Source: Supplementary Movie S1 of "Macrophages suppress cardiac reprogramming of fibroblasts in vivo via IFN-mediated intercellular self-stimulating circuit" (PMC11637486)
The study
The authors try to convert cardiac fibroblasts from infarcted adult mouse hearts into cardiomyocyte-like cells with the factors Mef2c, Gata4 and Tbx5 (MGT, switched on by doxycycline), and test what interferon signalling does in this conversion, in culture and in the heart.

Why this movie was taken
It belongs to the functional examination of cultured cells. Fibroblasts were isolated from the infarcted area 6 days after coronary ligation, infected with lentiviruses in 24-well plates, and kept in reprogramming medium for about 4 weeks. The text cites Movies S1 and S2 together for cells with MGT plus a short hairpin RNA against Ifnar1 or Ifnar2 (the two chains of the type I interferon receptor). The file has no caption or label, so which hairpin this one shows, or whether it is a non-targeting control, is unsure. Single panel, transmitted light (the paper says brightfield), no fluorescent marker. No clock or scale bar is visible; frame interval and playback speed are not stated.

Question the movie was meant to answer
Do any cells in this culture contract spontaneously, and if so, where in the field and with what rhythm?

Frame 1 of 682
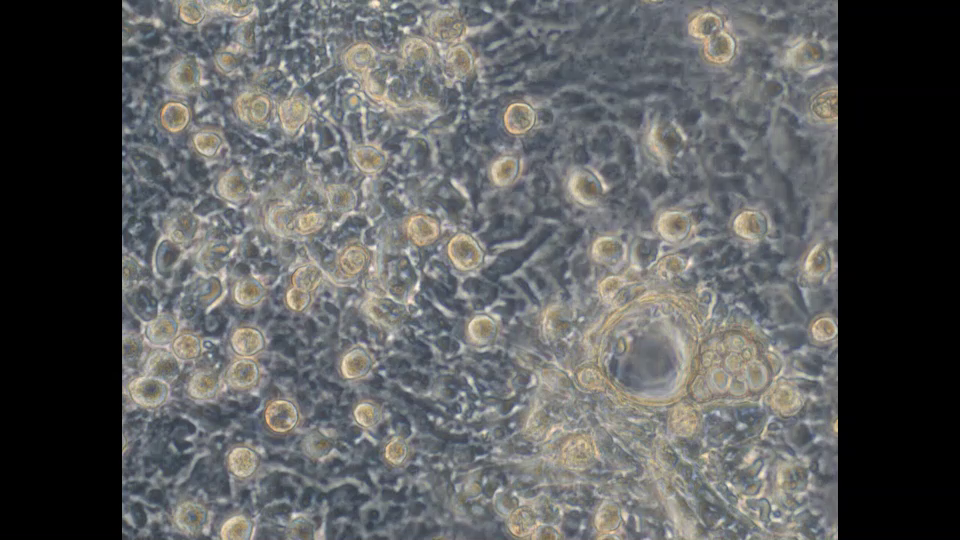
This culture began as fibroblasts from a mouse infarct, cells that normally lay down scar and rarely, if ever, become muscle. Mef2c, Gata4 and Tbx5 push them to switch on cardiac genes. A converted cell would need sarcomeres, excitable membrane and calcium cycling through the sarcoplasmic reticulum before it could beat unprompted. Type I interferon signals through Ifnar1 paired with Ifnar2 to JAK–STAT, so losing either chain should blunt the response; whether this dish carries such a hairpin is unknown. The movie tests the end point, rhythmic shortening, which would also tug passively on attached neighbours.

After about four weeks the cells have packed into a crowded, probably multilayered sheet, with no obvious open gaps and few individual outlines to follow. Many round, refractile cells sit on or in it, singly or in small groups; they could be poorly attached, dying or immune cells carried over from the infarct. On one side, a large clear cavity has a layered, fibrous wall, next to a body crammed with vesicles, and strands fan out from them into the sheet, suggesting mechanical connection. Phase-type contrast cannot reveal sarcomeres here, so identity is open, and a single frame cannot show whether anything contracts.

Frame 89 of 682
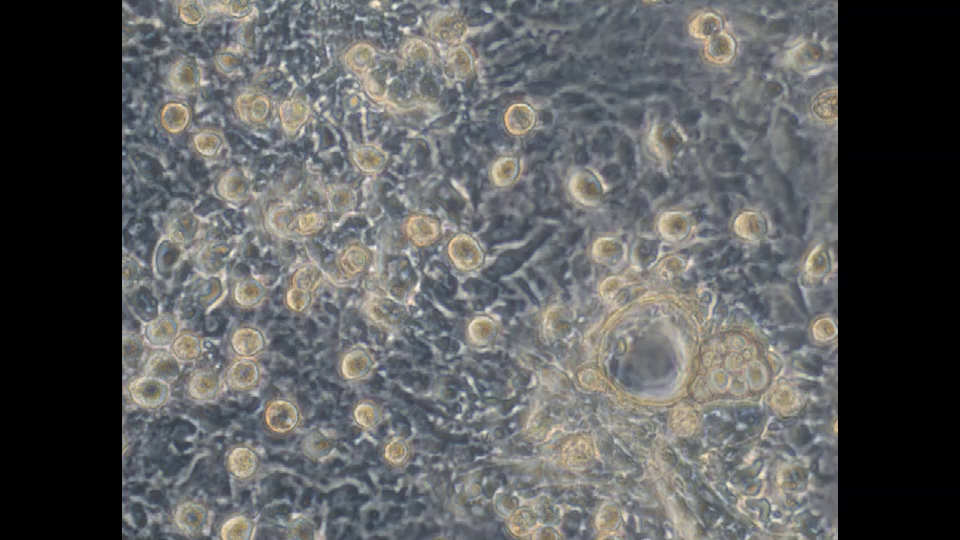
Part of this culture is already contracting, at two separate sites. The fibrous bundle that runs from under the cavity into the sheet slides back and forth along its own length. Near frames 22 and 70 its far end and its middle move toward each other and then part again, so the stretch between them shortens by roughly 1.5–2% and releases. That is what a contractile cell in or under the bundle would do, and a passive strand in still medium would not. The second site is a group of round cells with a thick curved strand, at the edge of the crowded patch, which also shifts and returns.

Most shortenings fill only one recorded picture, and a new picture comes only about every five file frames, so comparing a few resting moments misses them. The vesicle-filled body and most of the sheet stay almost still, which argues against vibration or drift of the whole dish. Round cells at the active site ride with it, so they are attached, though this does not show that they pull. Rapid, local, reversible shortening fits a converted cardiac-like cell. Cultured myofibroblasts also make small, calcium-linked contractions (PMC3653915), so identity stays open.

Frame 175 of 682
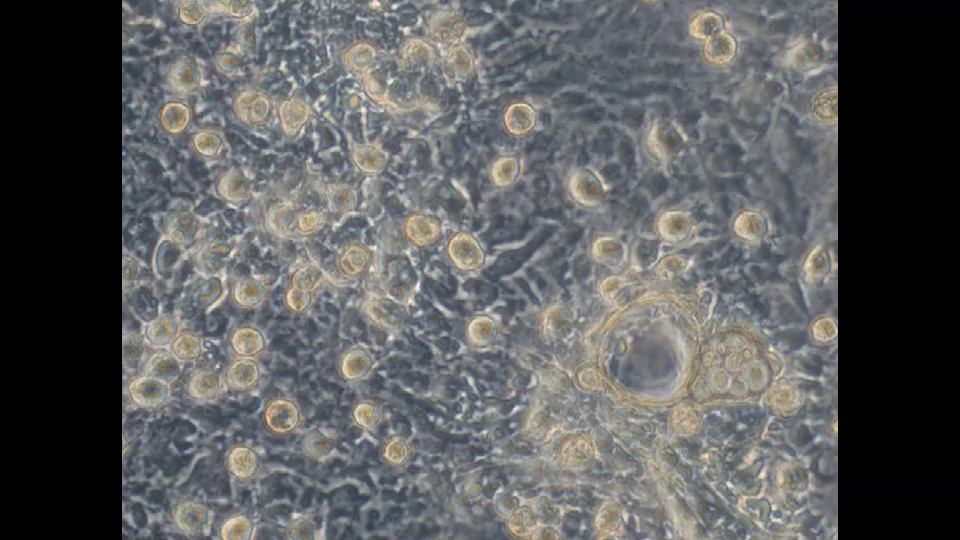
The two contractile sites stay active. The bundle's stretch between middle and far end shortens again near frame 152 and is released in the next picture. The part nearer the cavity shortens at other moments, about frames 90 and 162, so the bundle does not act as one unit and probably holds more than one contractile cell or segment. The edge of the crowded patch is also drawn together near frame 152, and its round cells and curved strand are carried along.

The rest of the sheet barely moves, and the tug fades within a few cell widths. Matrix and unconverted fibroblasts probably absorb it, because they resist stretch and do not add force of their own. Such small patches fit inefficient reprogramming: in other work, only a fraction of fibroblasts that switch on cardiac proteins go on to build contractile structures (PMC6800441). Irregular spacing would fit immature pacemaking, but sparse sampling could also break up a regular beat. The motion does not tell us whether this dish carries an Ifnar hairpin or the control.

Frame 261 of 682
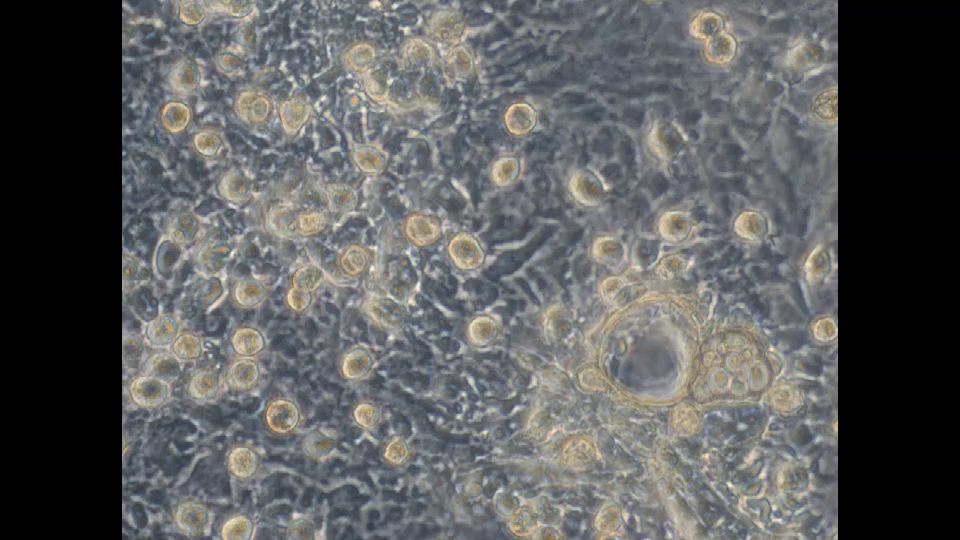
The bundle under the cavity contracts, while the vesicle-filled body beside the cavity does not take part. Near frame 205 the bundle's far end and middle draw together by nearly 2% of the length between them, and the strands joining the cavity wall are moved in the same moment. The body shows only a barely measurable shift and its vesicles keep their neighbours. The pulling cells therefore probably lie in or under the strands on the sheet side of the wall, with the body a nearly passive neighbour.

The edge of the crowded patch contracts at moments of its own, near frames 181, 195 and 248. If one pacemaker drove both sites through gap junctions, their movements should share a timetable, perhaps with a constant delay. I see no such sharing here, so the sites are probably excited independently, with non-conducting fibroblasts and matrix between them. Contraction confined to small islands, with no beat spreading through the sheet, fits a culture in which few cells have converted.

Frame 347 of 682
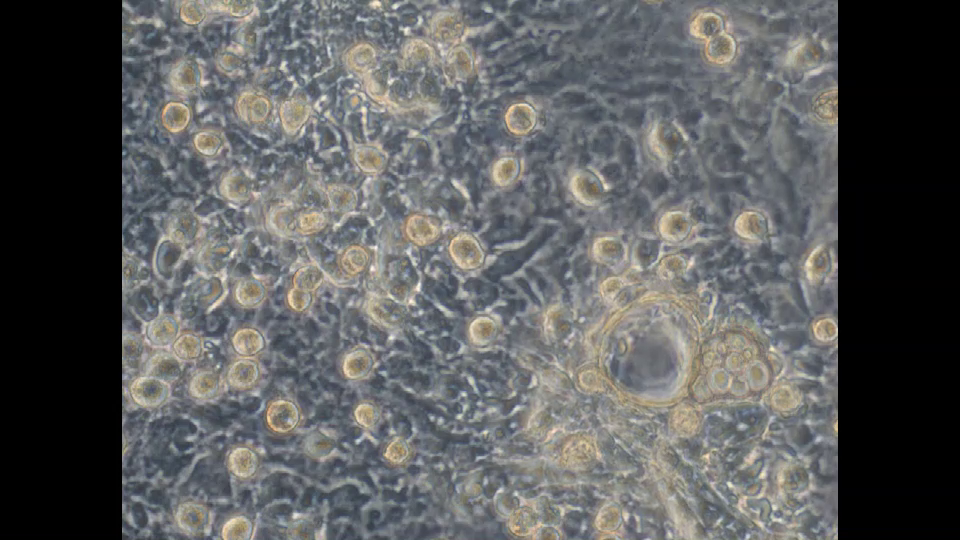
The bundle gives a clear reversal within this interval. Near frame 325 its middle and far end slide together toward the far end, and near frame 339 the far end is pulled back toward the cavity, shortening the stretch between them by about 1.5%. Movement is mainly lengthwise, about twice as large as across the bundle, as expected if sarcomeres or stress fibres lie along it. The two directions suggest that contractile segments pull against each other, so one part may be stretched passively while its neighbour shortens.

The strands fanning from the cavity wall do move, least near the wall and more farther out. The wall and the vesicle-filled body probably act as a stiff anchor: the cavity keeps its outline and the vesicles keep their packing. The edge of the crowded patch tightens separately, most clearly around frames 301–320. Electrical activity could spread farther than this movement, but transmitted light would not show it.

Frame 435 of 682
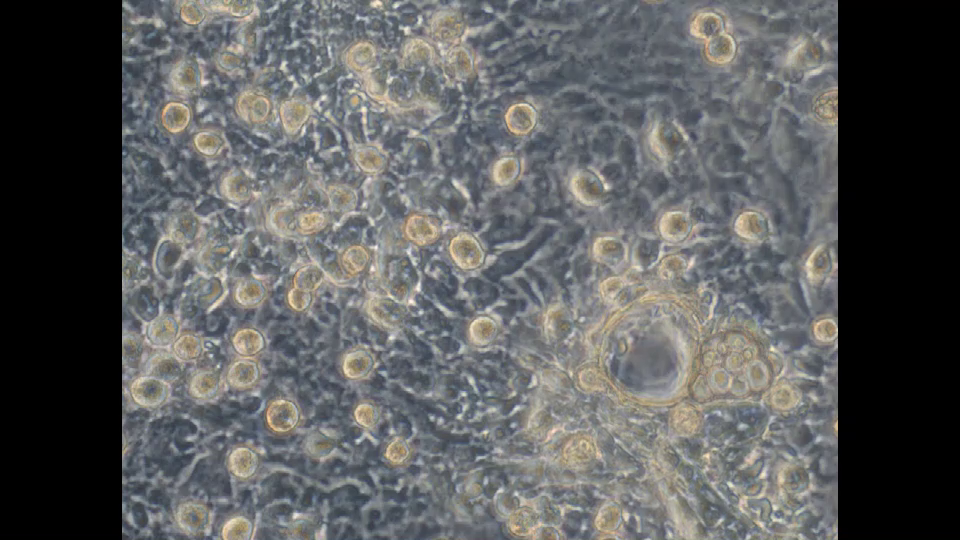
Both sites keep contracting, the bundle slightly less vigorously than in the previous interval. Its far end is drawn in near frames 349 and 387, and the edge of the crowded patch tightens near frames 358, 368 and 411. These moments again do not coincide, which supports separate excitation of the two sites. After each tug the structures return near their resting places, as a cell that relaxes against elastic matrix would. Slow crawling or remodelling would instead leave a lasting change.

The vesicle-filled body remains mechanically quiet: the same large vesicles keep their neighbours and their places against the shared wall, and the cavity keeps its outline. It is probably a vacuolated cell or a cluster held by the wall, but its identity is unknown. Round cells away from the two sites stay in place, so little force reaches them. The gaps between tugs vary, and with so few pictures per tug I cannot say whether the cells fire irregularly or the recording skips beats.

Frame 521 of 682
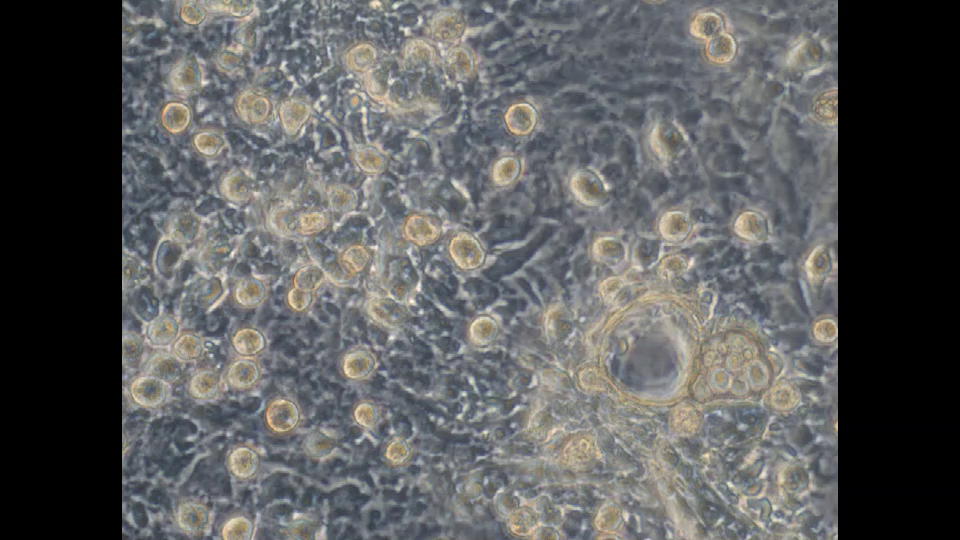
The bundle now contracts in different segments at different moments. Near frame 459 the stretch toward its far end shortens by about 1.5%, and near frame 483 the stretch nearer the cavity shortens by a similar fraction. Its middle is carried toward the far end near frame 440 and back toward the cavity near frame 483. Cells pulling from both sides of that middle region, without a shared beat, would produce this. A single well-coupled muscle strip should shorten in a more repeatable pattern.

The edge of the crowded patch also tightens several times, near frames 436, 454, 469 and 493. The cavity keeps its shape beside all this, probably because its layered wall, perhaps matrix and fibroblasts, resists deformation. The vesicle-filled body is likewise left almost unmoved. Contractile cells tied to such stiff neighbours would spend much of their force as tension, so the small shortening probably understates their activity.

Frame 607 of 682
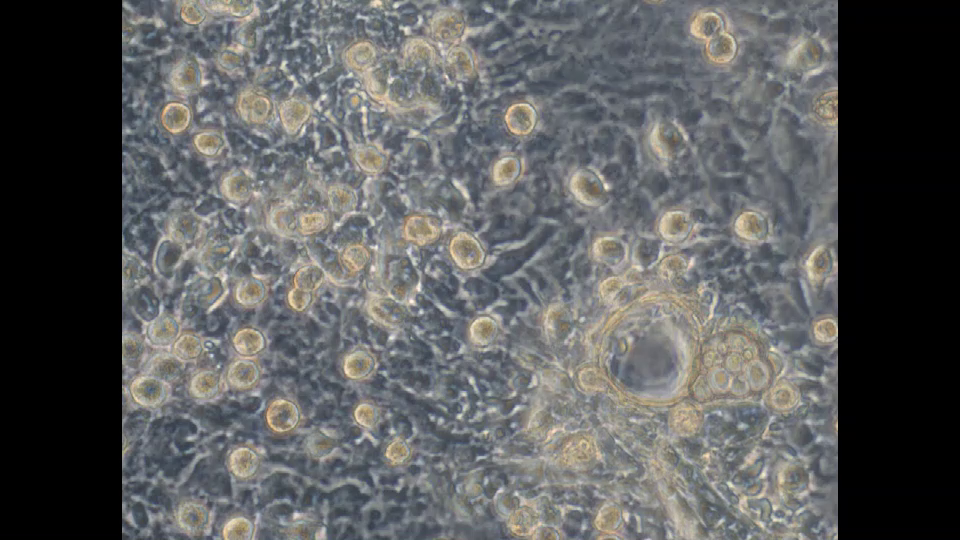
The edge of the crowded patch contracts most strongly here. Between frames 575 and 579 its curved strand and attached round cells jump together by almost a tenth of a round cell's width, then return over the following pictures. The bundle shortens near frame 570, by about 2% between its middle and far end, and relaxes more gradually than usual. Movement at two fixed places, repeated with the same neighbours pulled each time, is expected of two resident contractile foci. Flicker would not keep to these places or align with the bundle.

The foci again act at unrelated moments. The wide area between them stays almost still, so the sheet is a quiet layer with two active islands. One round cell in the crowded patch has slowly become lobed, and the inner boundary of another has shifted. These changes build up without reversing, so they are not beats; living cells rearranging their cortex would fit, although dying cells or a slight focus change could look similar.

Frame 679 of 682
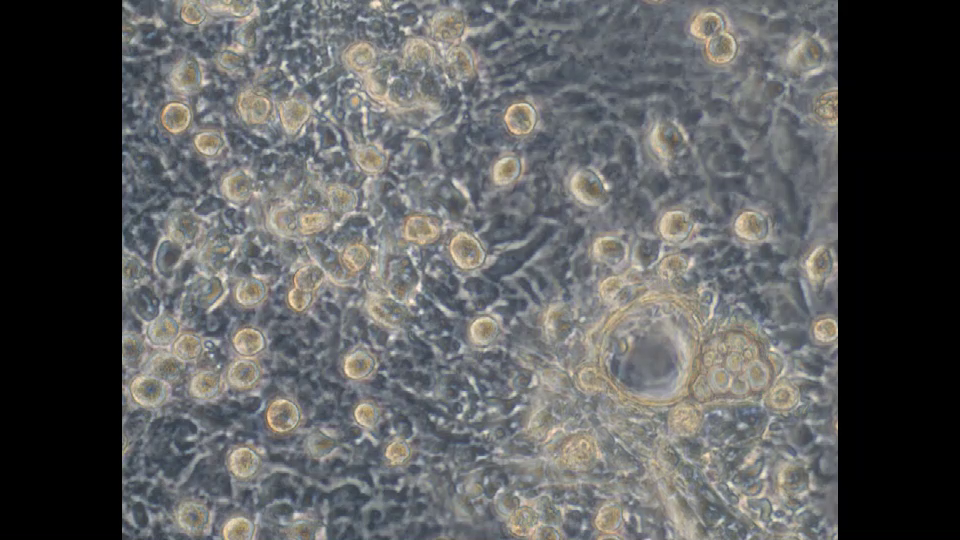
The culture ends with both foci still contracting. The bundle shortens near frame 613, by nearly 2%, and again near frame 675. The segment nearer the cavity shortens near frame 666, and the edge of the crowded patch swings one way near frame 661 and back by frame 667. The wide sheet, the cavity outline and the vesicle-filled body hold their shape, so force stays local. The lobed round cell keeps its new outline, a slow change separate from the beating.

Contraction began before the recording's first tugs and has not run down by its last, so it needs no outside trigger visible here and is probably self-generated. Its timing stays irregular and the two sites stay uncoordinated, which fits immature cells with separate pacemakers. A fast regular beat caught by too few pictures would look equally irregular. Calcium imaging with a faster camera, and staining for sarcomeres in the same field, would separate these and test whether the pulling cells are cardiac-like. The movie cannot show whether interferon-receptor knockdown improved function, or whether this dish received it.

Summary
Reprogramming aims to turn scar-forming fibroblasts into cells with sarcomeres, calcium cycling and self-generated excitation, which would shorten and pull on attached neighbours. After about four weeks the culture is a dense sheet with many round, refractile cells and a cavity with a layered wall, joined to a vesicle-filled body and to strands entering the sheet.

Two small islands in this sheet contract from the start of the movie to its end (real time unknown). One is the fibrous bundle running from under the cavity into the sheet. The other is a group of round cells with a thick curved strand at the edge of the crowded patch. Together, their clearly moving parts cover roughly a tenth of the field. The bundle slides mainly along its own length, and the stretch between its middle and far end shortens by up to about 2% and releases. The vesicle-filled body, the cavity outline and most of the sheet stay almost still, so force remains local, probably absorbed by matrix and unconverted fibroblasts. Separately, a few round cells slowly change outline; that is not beating. Transmitted light cannot show whether the pulling cells are cardiac-like.

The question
Yes, parts of this culture contract spontaneously, with no visible trigger, at the two sites above. Clear shortenings of the bundle fall near frames 22, 70, 152, 205, 267, 339, 459, 570, 613 and 675, with weaker ones between. Most last a single recorded picture, and the gaps range from one picture to about fifteen. No regular period stands out. A new picture appears only about every five file frames, so a fast regular beat could look irregular, and a rate in beats per minute cannot be given. The two sites move at unrelated moments, and segments within the bundle are often out of step, so there is no beat shared across the sheet.

Spontaneous, reversible shortening fits converted cardiac-like cells. Cultured myofibroblasts can also make small, calcium-linked contractions (PMC3653915), so sarcomere staining is needed. Infarct fibroblasts given these three factors alone were reprogrammed very inefficiently in other work (PMC7953844). Nothing here identifies the hairpin, and without a matched control this movie shows no effect of interferon signalling.

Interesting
First, the bundle's segments pull against each other. Its middle is carried toward the far end near frame 440 and back near frame 483. Several poorly coupled cells with their own pacemakers could do this; so could one pacemaker with variable conduction, or aliasing of a fast beat. Fast calcium imaging along the bundle, with connexin 43 and α-actinin staining afterwards, would separate these. A gap-junction blocker should change the timing only if coupling matters.

Second, the vesicle-filled body beside the active bundle barely moves. It could hold lipid droplets in an adipocyte-like cell, vacuoles of a stressed cell, or a cluster of small cells, anchored by a stiff cavity wall. The stillness is clear, the identity is not. BODIPY with perilipin, a nuclear stain and a lysosomal dye would identify it, and collagen staining of the wall would test the anchor.

Third, round cells at the patch edge ride on the contraction, and others elsewhere slowly become lobed. Some may be living, attached cells, perhaps infarct-derived macrophages that could supply interferon or other signals. This is a guess. CD45 and F4/80 staining, a viability dye, and interferon measurements after depleting these cells would test it.

